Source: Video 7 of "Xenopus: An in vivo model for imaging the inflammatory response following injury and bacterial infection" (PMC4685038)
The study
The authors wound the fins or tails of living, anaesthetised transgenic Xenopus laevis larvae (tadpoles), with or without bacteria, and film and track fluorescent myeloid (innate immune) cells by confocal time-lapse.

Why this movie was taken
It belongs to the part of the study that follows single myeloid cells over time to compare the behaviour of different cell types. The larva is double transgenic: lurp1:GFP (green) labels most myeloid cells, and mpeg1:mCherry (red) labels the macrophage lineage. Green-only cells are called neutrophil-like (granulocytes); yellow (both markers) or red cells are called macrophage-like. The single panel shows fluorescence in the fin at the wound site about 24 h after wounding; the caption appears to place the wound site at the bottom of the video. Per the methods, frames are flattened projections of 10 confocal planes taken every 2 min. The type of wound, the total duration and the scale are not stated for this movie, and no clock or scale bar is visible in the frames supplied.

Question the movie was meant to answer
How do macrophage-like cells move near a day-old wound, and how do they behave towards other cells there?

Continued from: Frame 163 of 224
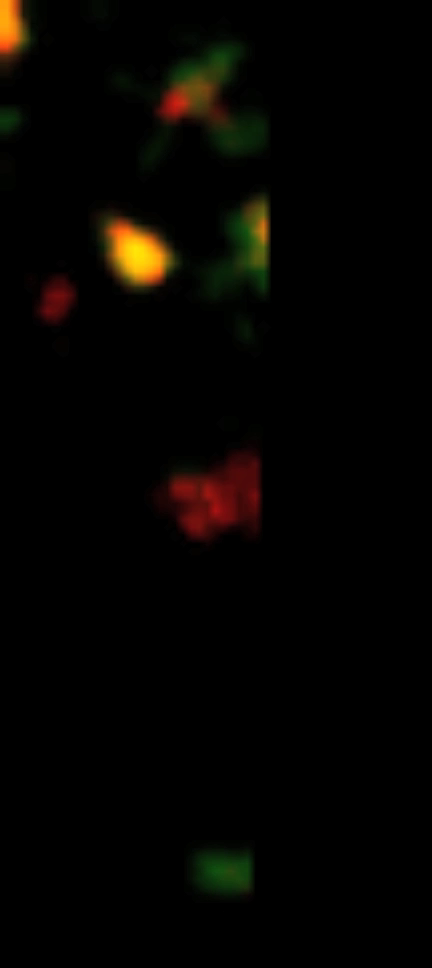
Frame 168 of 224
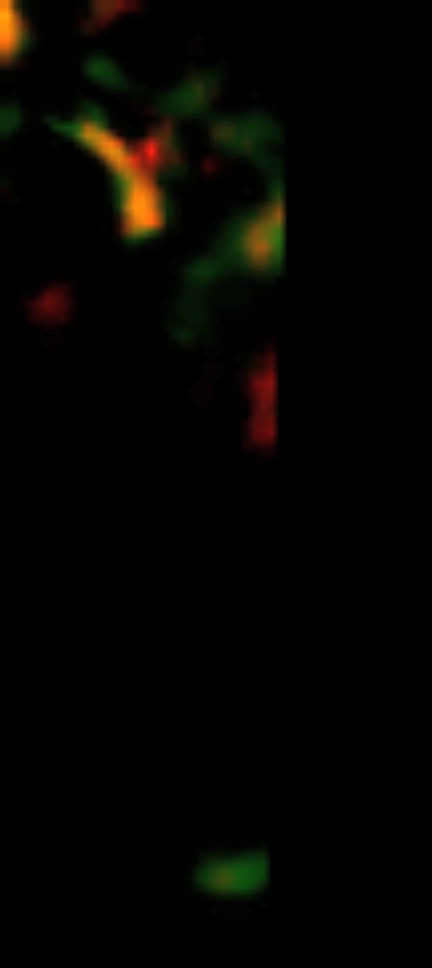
The bright double-positive macrophage repolarizes away from the presumed wound and crawls into contact with the GFP-bearing cell's mCherry patch. Within about 4 minutes (at 2 minutes per frame) it puts out a taper; its body then shifts into that space, leaving a short rear lobe, and finally stretches into a bent strand with a GFP-rich tip. Front extension followed by body flow fits this order.

The mCherry patch stretches toward the macrophage and ends against its flank, largely clear of the GFP-bearing body. This weakens the earlier reading of carried cargo: the patch may be a separate mCherry-rich macrophage or part of a moving process. Transfer between cells is possible but unproven.

A GFP process from the border cell briefly reaches the macrophage, then points woundward instead, another transient touch.

The joint body contracts, brightens, then moves sideways and away from the wound, mostly out of the field, so engulfment may stay unresolved. The wound-proximal neutrophil-like cell stays put.

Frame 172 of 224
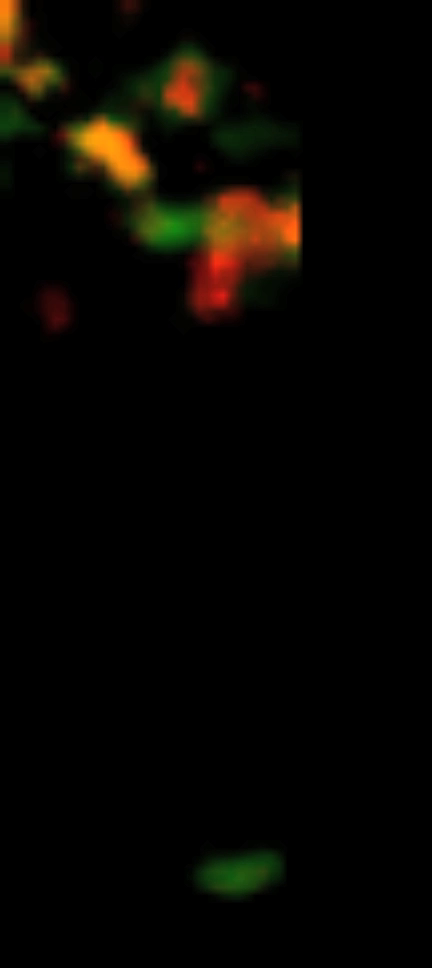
The joint body comes back into the field and crawls away from the presumed wound into the border cell; its GFP-poor reporter balance is the same as when it left, which supports this being the same body. Over about 6 minutes (2 minutes per new image) it spreads a broad mCherry-rich front with a thin process toward that cell, gathers its bulk behind the process, then presses against or overlaps it. This again fits actin-driven extension followed by contraction. mCherry-rich material now also lies across the border cell, leaving a lobe on the wound side. Wrapping, passage above or below, or redistribution within the border cell could explain this, so engulfment is unproven.

The bright macrophage shortens, stretches toward the border cell, then shortens again. A GFP-rich lobe between them brightens and ends continuous with the border cell, probably its process.

The mCherry patch leaves the macrophage and becomes rimmed by GFP, moving with the GFP-bearing cell. This revives the cargo or uneven-labelling reading over a separate macrophage.

The wound-proximal neutrophil-like cell stays put.

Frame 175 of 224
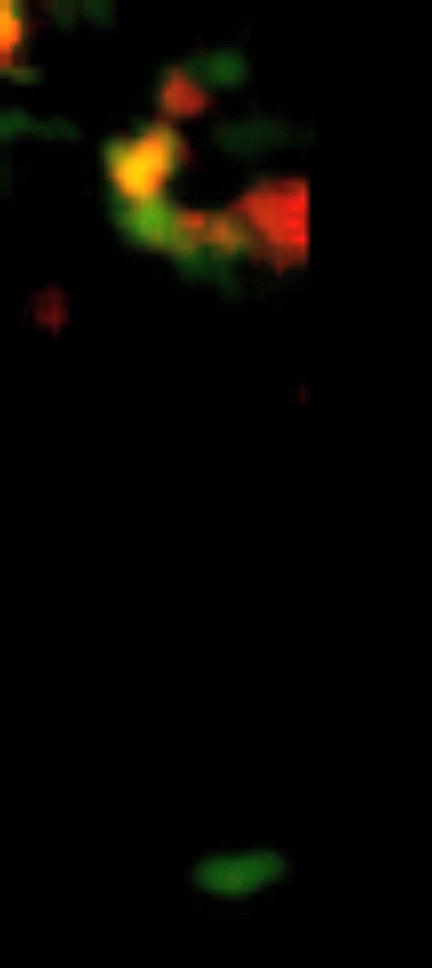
The bright double-positive macrophage takes another step, this time into the GFP-rich lobe beside the border cell. Within about 2 minutes (2 minutes per new image) it forks and sends a strand along that lobe. About 2 minutes later its body has gathered into a compact, brighter mass against the lobe, consistent with actin-driven extension followed by rear contraction.

The mCherry-rich mass covering the border cell draws in its wound-side lobe and collects at the field border, leaving GFP-bearing territory with only small mCherry patches between it and the macrophage. This favours the joint body crawling across its neighbour rather than engulfing it. The patches could be trailing processes or transferred material, which the projection cannot separate. A faint GFP process now points woundward from this bridge.

The other mCherry patch shifts from inside its GFP rim to one side, facing the macrophage and nearly joined to it, so the cargo reading weakens again. The wound-proximal neutrophil-like cell stays put.

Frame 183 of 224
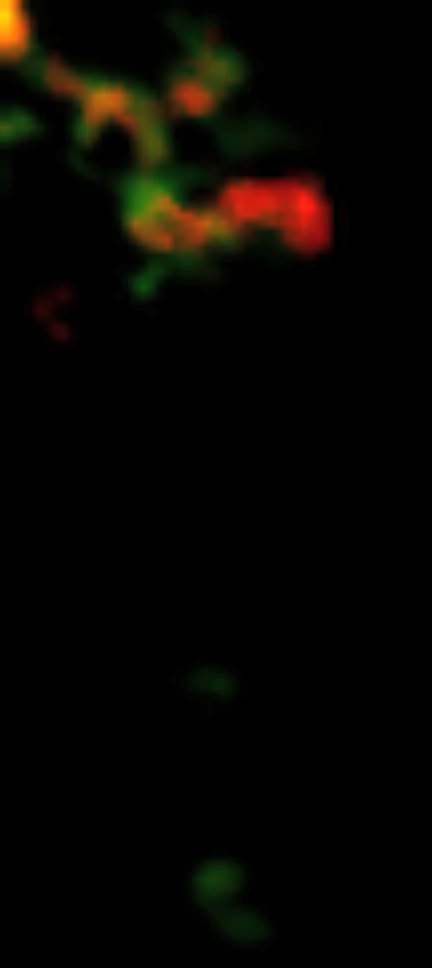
The bright double-positive macrophage leaves its latest contact, moving away from the presumed wound and sideways. For about 6 minutes (2 minutes per new image) it rounds up beside the GFP-rich lobe. Then within about 4 minutes it thins into a branched strand reaching nearly to the bright cell at the far field corner, with a slender GFP-bearing tail toward its old contact. Rapid actin-driven extension with cytoplasm flowing forward fits this.

The joint body and border cell stay connected. mCherry-rich material fills more of the bridge, then becomes patchy, so the joint body has not simply crawled past as suggested earlier; persistent overlap, shared processes or transfer remain possible.

Closer to the wound, a dim GFP-only, neutrophil-like cell enters and travels sideways by about its own length. The long-stationary neutrophil-like cell, the first macrophage's old neighbour, rounds, then dims into two lobes, one toward the wound. This is probably renewed protrusion or movement out of the imaged depth, although fragmentation or a second cell cannot be excluded.

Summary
A day after wounding, the fin holds myeloid cells that patrol by changing shape. Macrophage-like cells push out a process, flow into it, contract the rear, pause and repolarize, an order that fits actin-driven crawling with actomyosin contraction. One movie frame in three repeats the one before, so times count 2 minutes per new image and the whole movie covers about 5 hours.

An mCherry-rich macrophage probed in place for about 45 minutes, stepped nearly a cell length past a GFP-dominant neighbour that stayed intact, and made further steps up to about 100 minutes. By about 108 minutes it ran into a round double-positive cell. The two formed one persistent body, which lost most of its GFP between about 130 and 152 minutes and crawled away from the presumed wound from about 205 minutes. From about 228 minutes it overlapped a border cell; they exchanged sides, drew apart by about 255 minutes, touched again and were separate by about 284 minutes.

Farther from the wound, other macrophages gathered, touched and separated from about 144 minutes. The GFP-dominant neighbour, the most wound-proximal cell for most of the movie, stayed put for about 240 minutes, then dimmed and was gone by about 246. Frames after 183 (about 242 minutes) have no notes of their own.

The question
The movie answers this partly. Macrophage-like cells move in bursts, with frequent reversals and no steady course toward the presumed wound (frames 22–81, 120–138, 159–183). Most contacts are brief and exploratory: cells brush past, touch, pull back or crawl into new neighbours, and both partners usually remain intact (frames 36–58, 120–129, 163–175). One encounter differs: a macrophage runs into a round cell, they stay together (frames 81–120), and they later move as one body (frames 159–183). Engulfment is the best-supported reading, because the round cell's GFP disappears while mCherry persists, but the flattened projection cannot fully exclude stacking. The shifting image border hides cells near the wound: a double-positive cell at the field's edge vanishes behind it around frame 45 and one reappears in nearly the same place from about frame 199. Too few neutrophil-like cells are visible for a firm comparison between cell types.

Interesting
First, the joint body's GFP falls to well under half its starting level within about 22 minutes (frames 99–115), while mCherry falls much less and other macrophages keep their reporter balance. GFP is quenched in acidic phagosomes and mCherry is not [PMC11024195], so an engulfed, acidified cell is likely; mCherry saturation and the lack of depth information limit this. Confidence is moderate. Full z-stacks, a pH-sensitive reporter and a death marker such as annexin V would test it.

Second, two macrophages meet and separate within minutes, one retracting its front, yet that cell soon crawls into another group (frames 120–129). Contact repulsion may be weak or partner-dependent. Confidence is low, from one clear case. Velocity changes before and after many contacts, compared with randomized tracks, would test it.

Third, the GFP-dominant cell near the wound holds its place for about four hours, then rounds, splits into two dim lobes and vanishes within about 8 minutes (frames 180–186). It could have crawled away, left the imaged depth or died, and its weak mCherry leaves its identity open. Confidence is low. Deeper stacks with a neutrophil-specific marker and a death reporter would distinguish these.

